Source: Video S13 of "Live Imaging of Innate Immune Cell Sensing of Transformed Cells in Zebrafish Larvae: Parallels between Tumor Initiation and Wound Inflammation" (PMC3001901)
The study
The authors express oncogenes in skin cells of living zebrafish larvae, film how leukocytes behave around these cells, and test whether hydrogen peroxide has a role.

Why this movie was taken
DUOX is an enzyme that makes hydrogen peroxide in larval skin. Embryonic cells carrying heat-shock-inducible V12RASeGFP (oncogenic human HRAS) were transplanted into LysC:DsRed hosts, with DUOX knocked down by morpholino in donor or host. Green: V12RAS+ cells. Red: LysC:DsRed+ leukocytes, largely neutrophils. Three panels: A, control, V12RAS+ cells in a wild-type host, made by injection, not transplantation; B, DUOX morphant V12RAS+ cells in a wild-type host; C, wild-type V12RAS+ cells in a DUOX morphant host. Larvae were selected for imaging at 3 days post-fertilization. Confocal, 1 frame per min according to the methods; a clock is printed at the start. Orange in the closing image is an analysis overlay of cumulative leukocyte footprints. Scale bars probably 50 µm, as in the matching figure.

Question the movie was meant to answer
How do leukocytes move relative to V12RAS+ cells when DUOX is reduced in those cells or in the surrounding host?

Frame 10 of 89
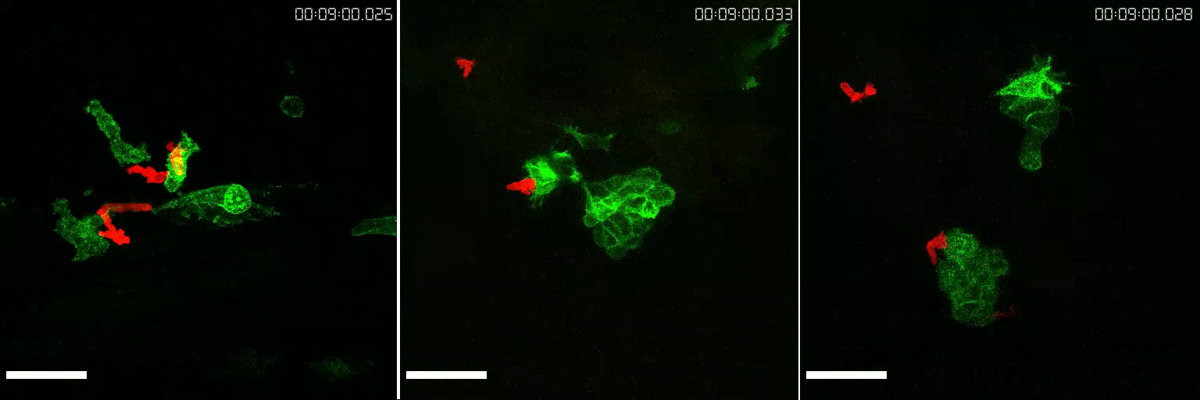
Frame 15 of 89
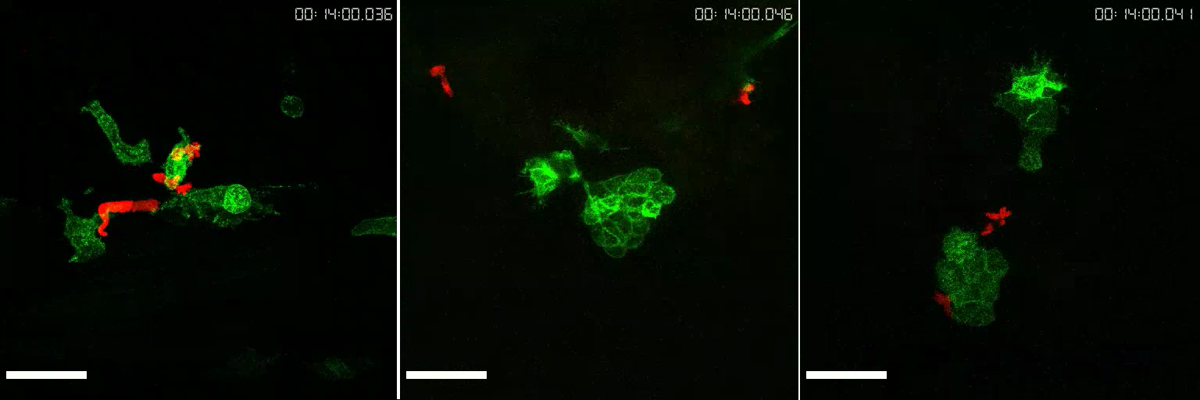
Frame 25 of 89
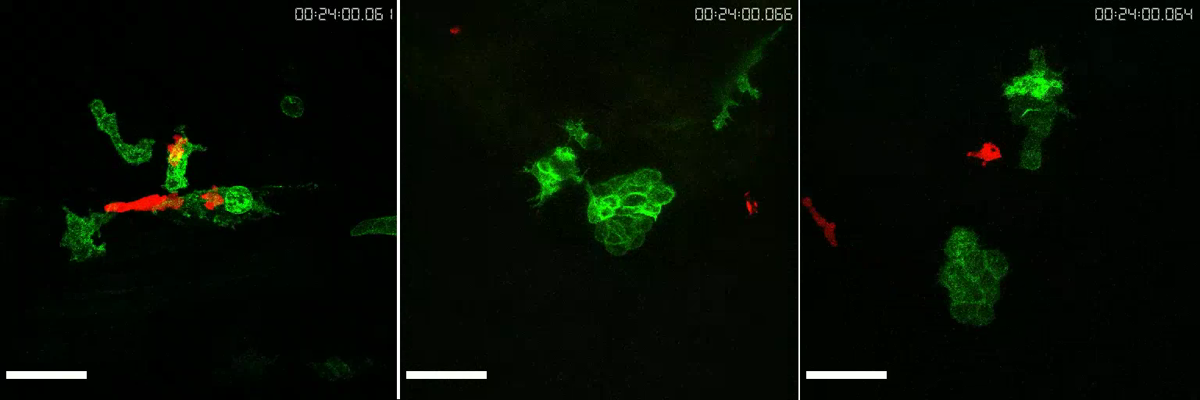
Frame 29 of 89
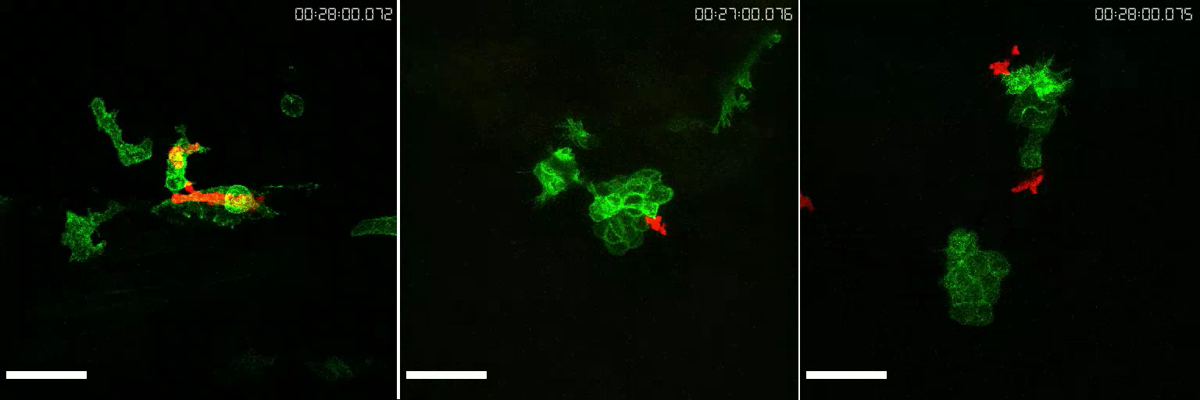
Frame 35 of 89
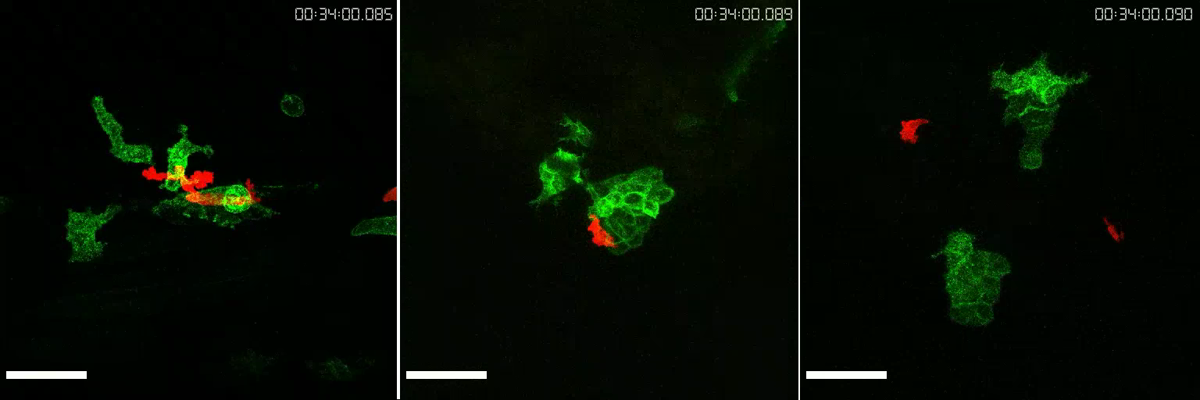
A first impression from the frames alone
Leukocytes on the line are smooth rods, while those off it are branched, suggesting a confining channel. Frames: the leukocyte between the left and elongated cells is a smooth, even, dimmer rod that barely moves in frames 8-23, while its neighbour branches. Arrivals along the same line are also stretched and smooth (frames 41-46, 53-58, 73), and the LysC:DsRed band over the elongated cell keeps to a straight strip narrower than that cell. Leukocytes leaving the line become lobed and branched (frames 38-42, 61-63, 76-81). Known: leukocyte shape follows confinement. Inference: the rods may sit in a groove, nerve sheath or vessel, probably at another depth. The long 'hold' on the elongated cell could then partly be parking in a channel rather than contact with a V12RAS+ cell. The curl around its rounded part in frame 50 argues that some contact is real.

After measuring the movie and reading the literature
Leukocytes stretch along the fish's horizontal midline
In one zebrafish larva, white blood cells were stretched out in 10 of 11 tracked stretches along a straight line on the flank but in only 5 of 22 away from it; the line is probably the horizontal myoseptum, a normal travel route the authors already described, and whether it squeezes the cells was not tested.

What cannot be tested comes first: the movies are flattened and carry no label for nerve, lymphatic or septum, so depth and confinement remain open. The oncogene-free control larva (S3A) also goes against a general shape rule, with only 3 of 8 on-line segments elongated.

What is seen: in panel A red signal forms a ridge about one cell wide and about 190 µm long, nearly straight, bending on the right. In this larva 10 of 11 tracked segments on the bare line have aspect ratio 3 or more, against 5 of 22 off it. On-line cells are mostly horizontal (77% versus 25%) and have fewer ends, but neither width nor outline complexity differs. So 'stretched along the line' holds for one larva; 'smooth' is weak and 'squeezed' is unsupported. The early rod does creep, about 38 µm in frames 3-26, and merges with its neighbour.

The line recurs. S12 shows the same narrow track with or without inhibitors, and S3A shows passage along one line without oncogene. The authors call it the horizontal myoseptum, a patrolling path, and plot it in Figures 2 and 6. The shape repeats in S12 (11 of 14 segments), not in S3A. In S12 the 5 segments faster than 10 µm/min are all elongated against 6 of 11 slower ones, so speed may explain part of it, though S3A's fastest are not elongated.

Parking is unresolved. On one line in one larva, red is present 69% of the time over the elongated V12RAS+ cell and 2-13% on distant bare stretches; none of S3A's 8 segments lasts beyond about 6 min; one S12C cell crosses without stopping. But in S12B cells also linger 22 and 28 min where green is weak, and panel A's early rod sits between the green cells. I lean slightly to the V12RAS+ cell as the main cause (0.55).

Published work links tissue geometry to neutrophil behaviour; the nearest, PMC12889812, finds slower movement in confining epithelium than below it. Fast runs at unchanged width fit a low-resistance guide at least as well as a tight tube.

Conclusion: the route is known and the shape change is a one-larva case of a known kind. The useful residue is a caution: the control in Figure 7D lies on a normal traffic route and B and C show no such track, so its footprint includes some ordinary traffic. Whether this alters Figure 7G is unknown.

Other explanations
1. Tight confinement (groove, sheath). Needed test, not possible: depth and z-stacks. For: narrow track, on-line cells slightly dimmer. Against: width unchanged; runs up to 23-27 µm/min, whereas neutrophils confined by epithelium were slower than below it (PMC12889812). Likelihood 0.25.
2. Blood vessel. Against: crawling, reversals, sideways exit. 0.03. Lymphatic: untested, 0.07.
3. Lateral-line nerve or glia as the guide within the same midline. For: thin straight green line on the route in S12A, identity unknown. Needed test, not possible: nerve label. 0.25.
4. Elongation follows speed. For: in S12 5 of 5 segments faster than 10 µm/min have aspect ratio >=3, against 6 of 11 slower ones; stalled cells over the V12RAS+ cell are 2.4. Against: the almost stationary early segment is 3.1 and S3A's fastest three are 1.4-2.6. 0.4.
5. Parking on the route independent of V12RAS+ cells (the reader's second inference). For: S12B lingering at weak green, early rod in panel A. Against: S3A 0 of 8 long stays, panel A occupancy profile. 0.35.
6. Focus, projection or saturation. Against: alignment does not follow from dimness; S12A on-line cells are slightly brighter yet elongated. 0.1.
7. Merged neighbours. True for frames 11-25 and 53-58; isolated arrivals in frames 41-44 have aspect ratio 3.4-5.6. 0.1 as main cause.

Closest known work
Nearest: PMC3001901 itself (passages and Figures 2, 4, 6, 7 opened): same route, named and tracked. Left as new: the on/off shape contrast in one larva, and that Figure 7D's clone lies on the route.
PMC12889812 (passages opened): neutrophils in larval zebrafish epithelium meet a confining 'maze' and move slower than in sub-epithelial matrix; not the myoseptum, no V12RAS.
PMC12140350 (passages opened): neutrophil shape and surrounding-cell deformation in larval epidermis; no myoseptal route.
PMC12880755 (passages opened): neutrophils branched by tissue geometry; no straight track.
PMC9285731 (passages opened): macrophages patrol and crawl between lateral-line cells and Schwann cells after injury; different leukocyte and context.
PMC4221567 and PMC8120001 (abstract openings only): leukocyte recruitment to HRAS-expressing cells.

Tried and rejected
Tests against the reading: perimeter complexity and maximum width show no difference; S3A elongation fails, 3 of 8; S12B on/off contrast not clear; S12A and S12B occupancy along the route does not simply follow green. Mann-Whitney on blob-frames replaced by block bootstrap and segment counts. Brightness as depth proxy rejected: clipped, sign differs between S12A and S12B. S14, S2, S7 as negative controls rejected: no midline in view or too few leukocytes. S12D too faint for automatic tracking; only the authors' overlay shows the route. S3A static green cells at y=55-58 ignored. Not possible with these files: depth, nerve or lymphatic label, a larva-level comparison.

